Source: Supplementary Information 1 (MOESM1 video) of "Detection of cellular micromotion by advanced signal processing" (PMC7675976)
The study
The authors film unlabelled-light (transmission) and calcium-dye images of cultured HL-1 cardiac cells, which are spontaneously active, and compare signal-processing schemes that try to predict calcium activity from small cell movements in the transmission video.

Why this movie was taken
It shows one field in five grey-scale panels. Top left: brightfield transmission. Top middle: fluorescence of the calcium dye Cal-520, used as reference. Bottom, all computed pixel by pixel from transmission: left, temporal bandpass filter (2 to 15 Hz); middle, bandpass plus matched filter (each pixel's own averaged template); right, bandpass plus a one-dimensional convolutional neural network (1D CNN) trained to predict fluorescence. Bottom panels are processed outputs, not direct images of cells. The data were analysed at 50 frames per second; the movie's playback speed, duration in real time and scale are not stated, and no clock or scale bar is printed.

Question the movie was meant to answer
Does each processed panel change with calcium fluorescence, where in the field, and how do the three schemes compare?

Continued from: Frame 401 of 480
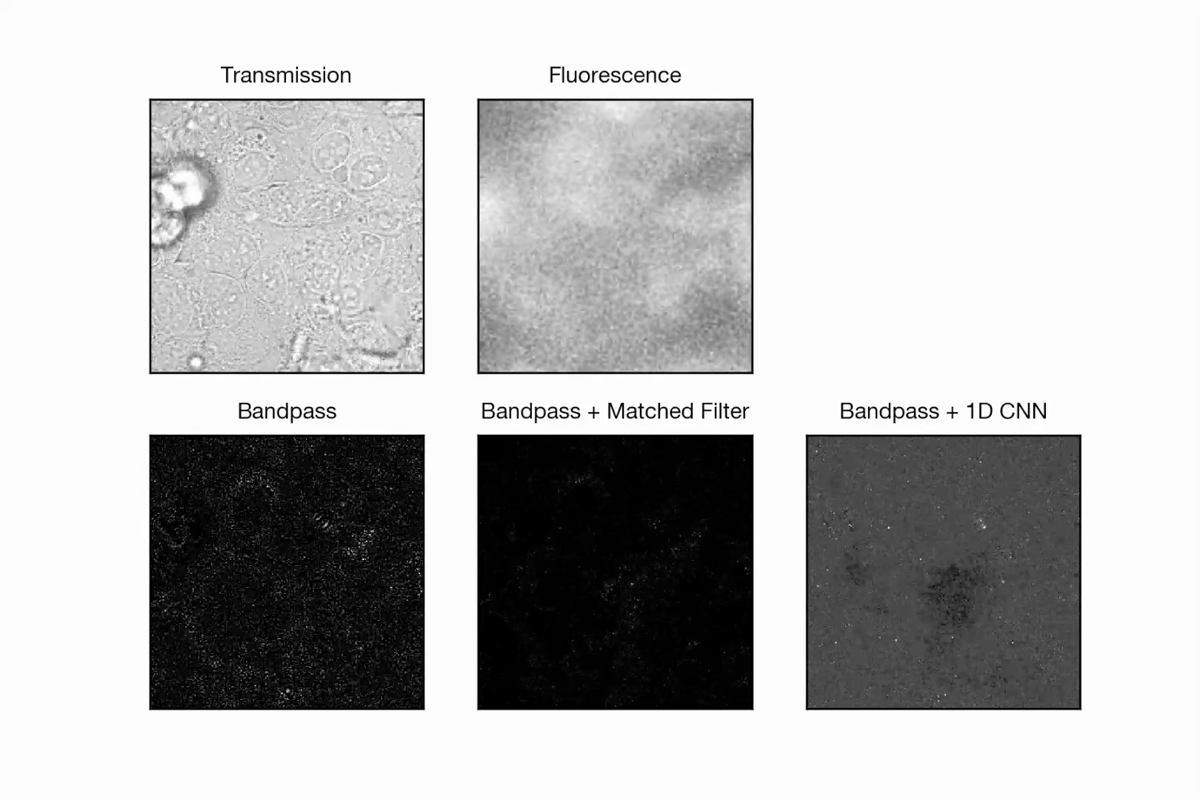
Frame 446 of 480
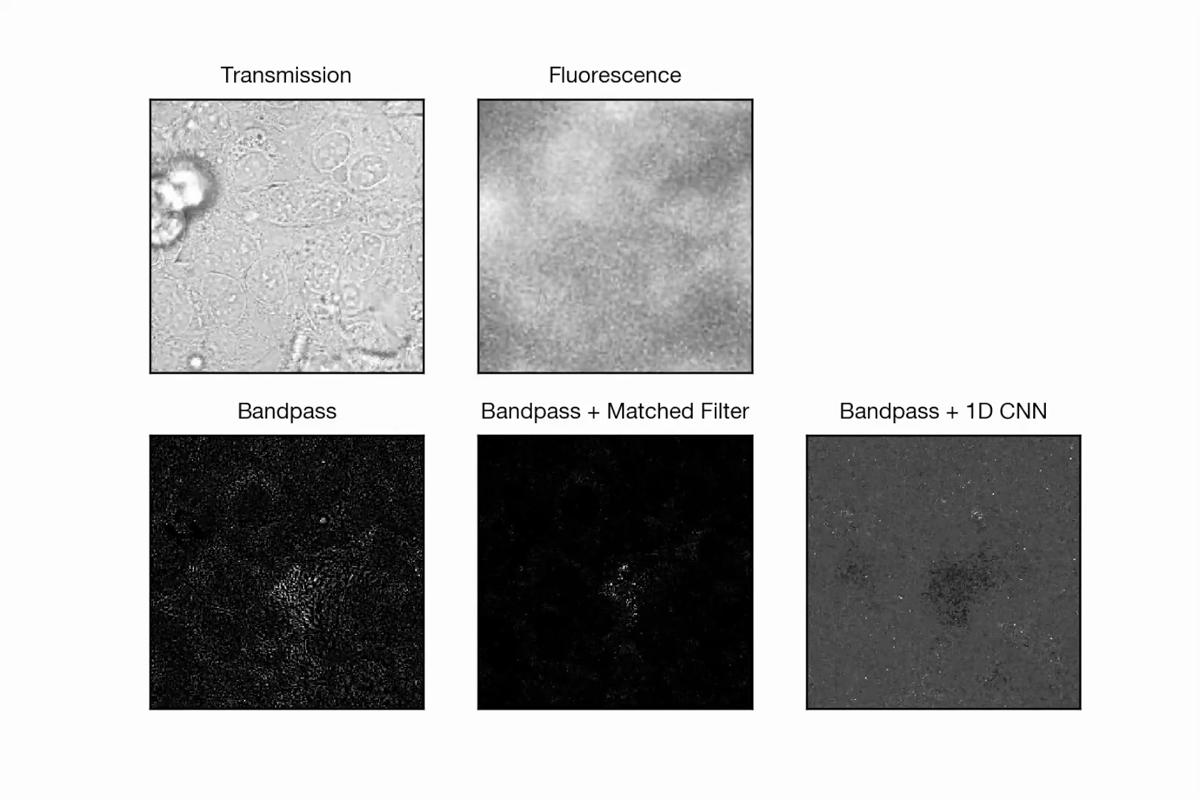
The central cells are probably entering a fourth beat, only about 67 movie frames after the third calcium rise; the two earlier gaps were about 130 and 190. Bandpass texture and matched-filter signal stay low in this group for most of the interval, then rise together at the end, without the field-wide outlines expected from vibration. Such an early beat would fit irregular pacing. A local aftercontraction, driven by calcium leaking from the sarcoplasmic reticulum, is possible but less likely if the whole sheet fires next.

The cells have nearly finished clearing calcium first: Cal-520 falls from about a third of its rise to about 5% and regains its patchy resting pattern. It shows no new rise yet, so motion signal again leads visible calcium by a few frames, as before the earlier beats, probably through filter smearing.

The CNN's dark patch first deepens, then weakens partway and deepens slightly again over the central group without clearing. The undershoot of the third beat has probably merged with the darkness preceding the next, as a short diastole would allow.

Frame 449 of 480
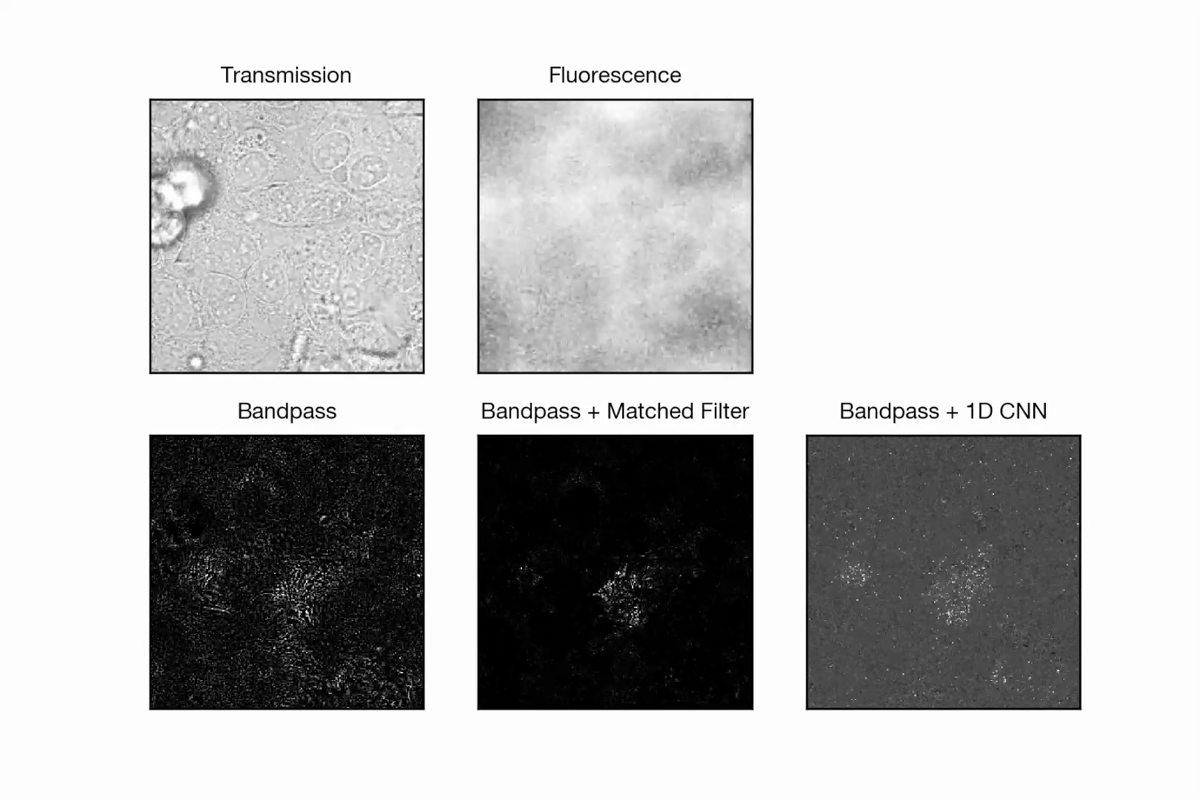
The sheet fires its fourth calcium transient, confirming a full early beat: Cal-520 brightens across nearly the whole field in one frame and climbs further two frames later. Recruitment of the whole sheet makes a purely local aftercontraction unlikely, though spontaneous calcium release could still have triggered the excitation elsewhere. The gap was only about 68 movie frames, yet the rise is nearly as large as the third and no smaller than the first two, so enough channels had recovered and enough calcium was stored for another sheet-wide release. Several rounded patches again stay dimmer during the upstroke, consistent with lagging nuclear calcium.

Shortening follows. Bandpass texture in the central group thins briefly after calcium starts rising, then returns stronger, with the side patch and corner cells joining. This repeats the gap seen in the earlier beats and supports filter ringing before the main movement. The CNN stays dark at calcium onset, passes through neutral, and turns bright in all three places two frames later. The matched filter strengthens steadily in the centre but shows the side patch only faintly.

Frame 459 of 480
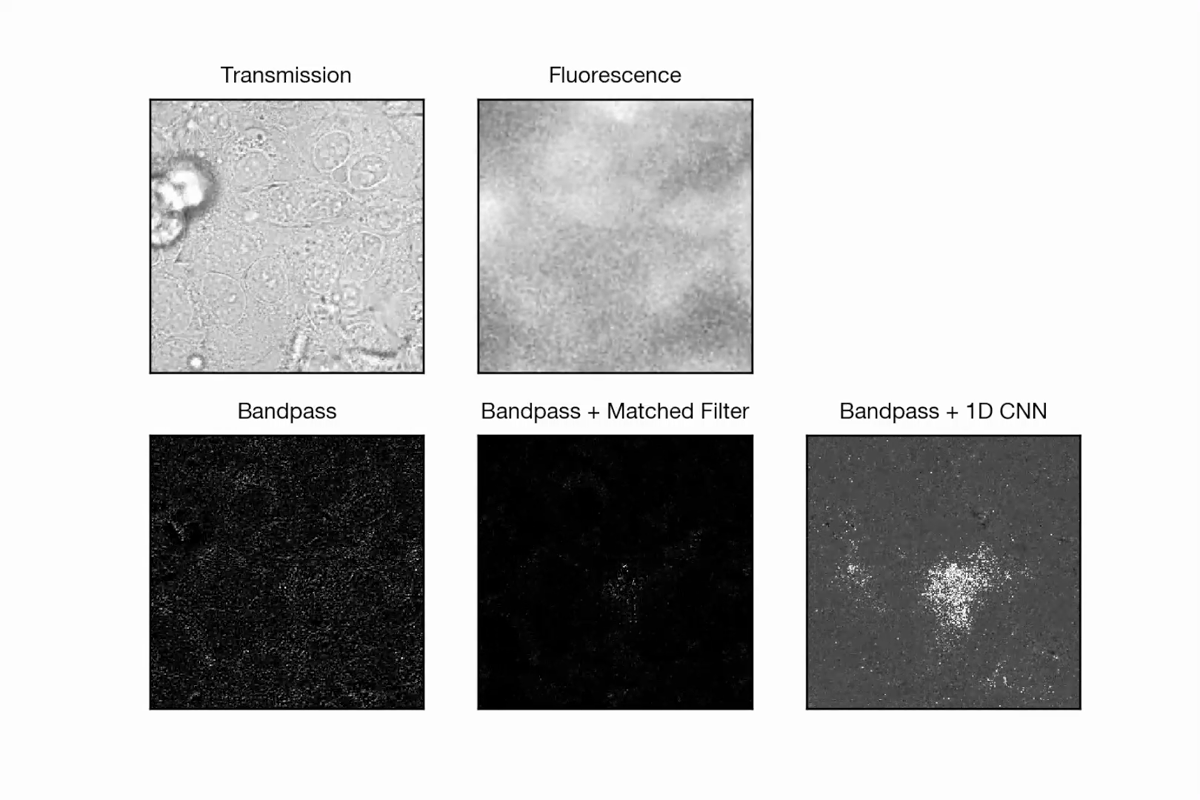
The sheet moves from peak contraction into the decline of its fourth transient, with fast shortening over while calcium is still raised. Bandpass texture peaks in the central group and spreads into its neighbours about two frames after the previous view, then collapses within about three more. Cal-520 peaks and then loses just over half of its rise across the field, and about two thirds in the central group, as SERCA and the sodium-calcium exchanger would produce. The dim rounded patches fill in and some now look relatively bright, again fitting delayed nuclear calcium.

The short preceding diastole has not visibly reduced which cells respond: the CNN brightens across the central group, side patch and corner cells much as before. This suggests contraction had largely recovered, although processed brightness does not measure force or calcium load. The CNN then holds for several frames after motion fades before thinning in the side patch and corner about two frames ahead of the central group. The regions faded together in the second and third beats, so this small difference probably reflects signal strength rather than an order of relaxation. The matched filter shrinks to faint central specks.

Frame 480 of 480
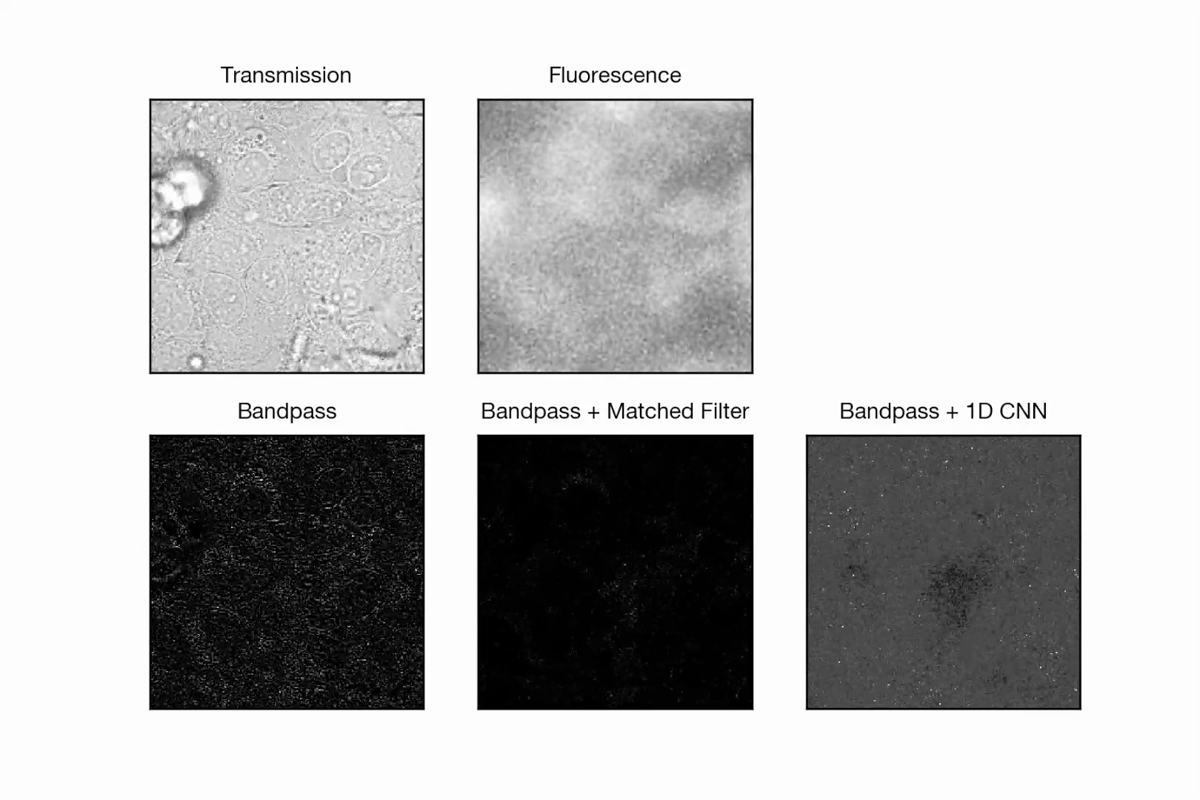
The sheet is in the slow decline of its fourth transient, with fast shortening over. Cal-520 falls smoothly from just under half to just under a fifth of its rise and its patchy contrast sharpens, fitting gradual clearance by SERCA and the sodium-calcium exchanger. The movie ends before calcium reaches rest.

The CNN brightness collapses within about five frames, passes through neutral, then turns dark over the central group, side patch and, faintly, the corner cells, when about a fifth of the central calcium rise remains. The bright-to-dark change comes about 20 frames after calcium onset, as in the third beat, so the short diastole did not visibly alter the motion pattern the network reads. A fourth such darkening again favours a processing undershoot.

The central cells show no new motion burst, and the matched filter keeps only faint specks. Across four beats, calcium rose nearly everywhere, but processed motion reported it mainly in the same few cells. The central ones also had a larger and briefer calcium rise than most of the sheet. The CNN recovered more of the moving cells, with flanking dark phases, while the matched filter rejected the granule better.

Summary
HL-1 cells form an electrically coupled sheet. In work on these cells, spontaneous depolarisation admits calcium, triggers sarcoplasmic release and makes myofilaments shorten, until SERCA and the sodium-calcium exchanger clear the calcium.

Here the sheet fired four times, with Cal-520 first rising at about frames 59, 191, 379 and 447. Each rise covered nearly the whole field within one to four frames, with no consistent direction, then fell steeply at first and more slowly later; about a fifth of the last rise remained at frame 480. Gaps of about 132, 188 and 68 frames show irregular activation of this field, yet the four rises were similar in size.

Clear movement was confined mainly to a central group, a side patch and weaker corner cells. Its main burst came one to four frames after visible calcium onset and ended while about half of the rise remained (frames 198, 389, 459), as expected if cells near peak shortening move little. Bandpass or matched-filter signal preceding visible calcium (frames 58, 190, 446) is probably filter smearing; the Cal-520 panel refreshes only every one to three frames, so shorter leads cannot be trusted. Real-time durations cannot be given.

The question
The movie answers it partly. All three processed panels change with every calcium transient, but only in a few places, while Cal-520 rises over more than 90% of the field. Bandpass marks the motion burst but also responds to vibration (frame 296) and a moving granule. The matched filter is cleanest but weak, mostly limited to the central group (frames 190, 389). The CNN gives the strongest contrast, covers the central, side and corner cells (frames 389, 459) and outlasts the motion; strong brightening still covers only about 6% of the field. Its brightness lasts 10 to 11 frames at half height, against 5 to 10 for central calcium, but it misses the slow calcium tail, turns falsely dark around beats (frames 358, 480) and reports the granule (frame 282). One field cannot rank accuracy.

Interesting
The three gaps are close to two, three and one times 65 frames. A regular pacemaker outside the field might fire every 65 frames, with some impulses failing to reach these cells. With only three gaps, this is a weak guess. Long, wide-field voltage imaging would show regular distant firing with blocked impulses if it is right.

The same few cells moved at every beat although their neighbours' calcium also rose. The central ones had a calcium rise about 1.4 times that elsewhere, and it fell faster than in most of the sheet, so stronger calcium drive may contribute. It is not the whole cause: other areas with large rises showed little movement, and the side patch moved with an ordinary rise. Better-organised myofibrils, different adhesion or more visible granules remain possible. The repeat is sure, the cause is not. Ratiometric calcium imaging, then staining alpha-actinin and focal adhesions, with traction-force imaging, could separate these.

Rounded Cal-520 patches brightened least at onset, then held while their surroundings dimmed and stood out late (frames 382, 389, 401). Several lie over nuclear outlines, and in mouse heart muscle cells nuclear calcium rises and falls later than cytosolic calcium [PMC4405540], so a nuclear lag is moderately likely. One slow, elongated area beside the central group does not match a clear nucleus and may be a cell that clears calcium slowly. Confocal imaging with a nuclear marker and nucleus-targeted calcium sensor would test it.

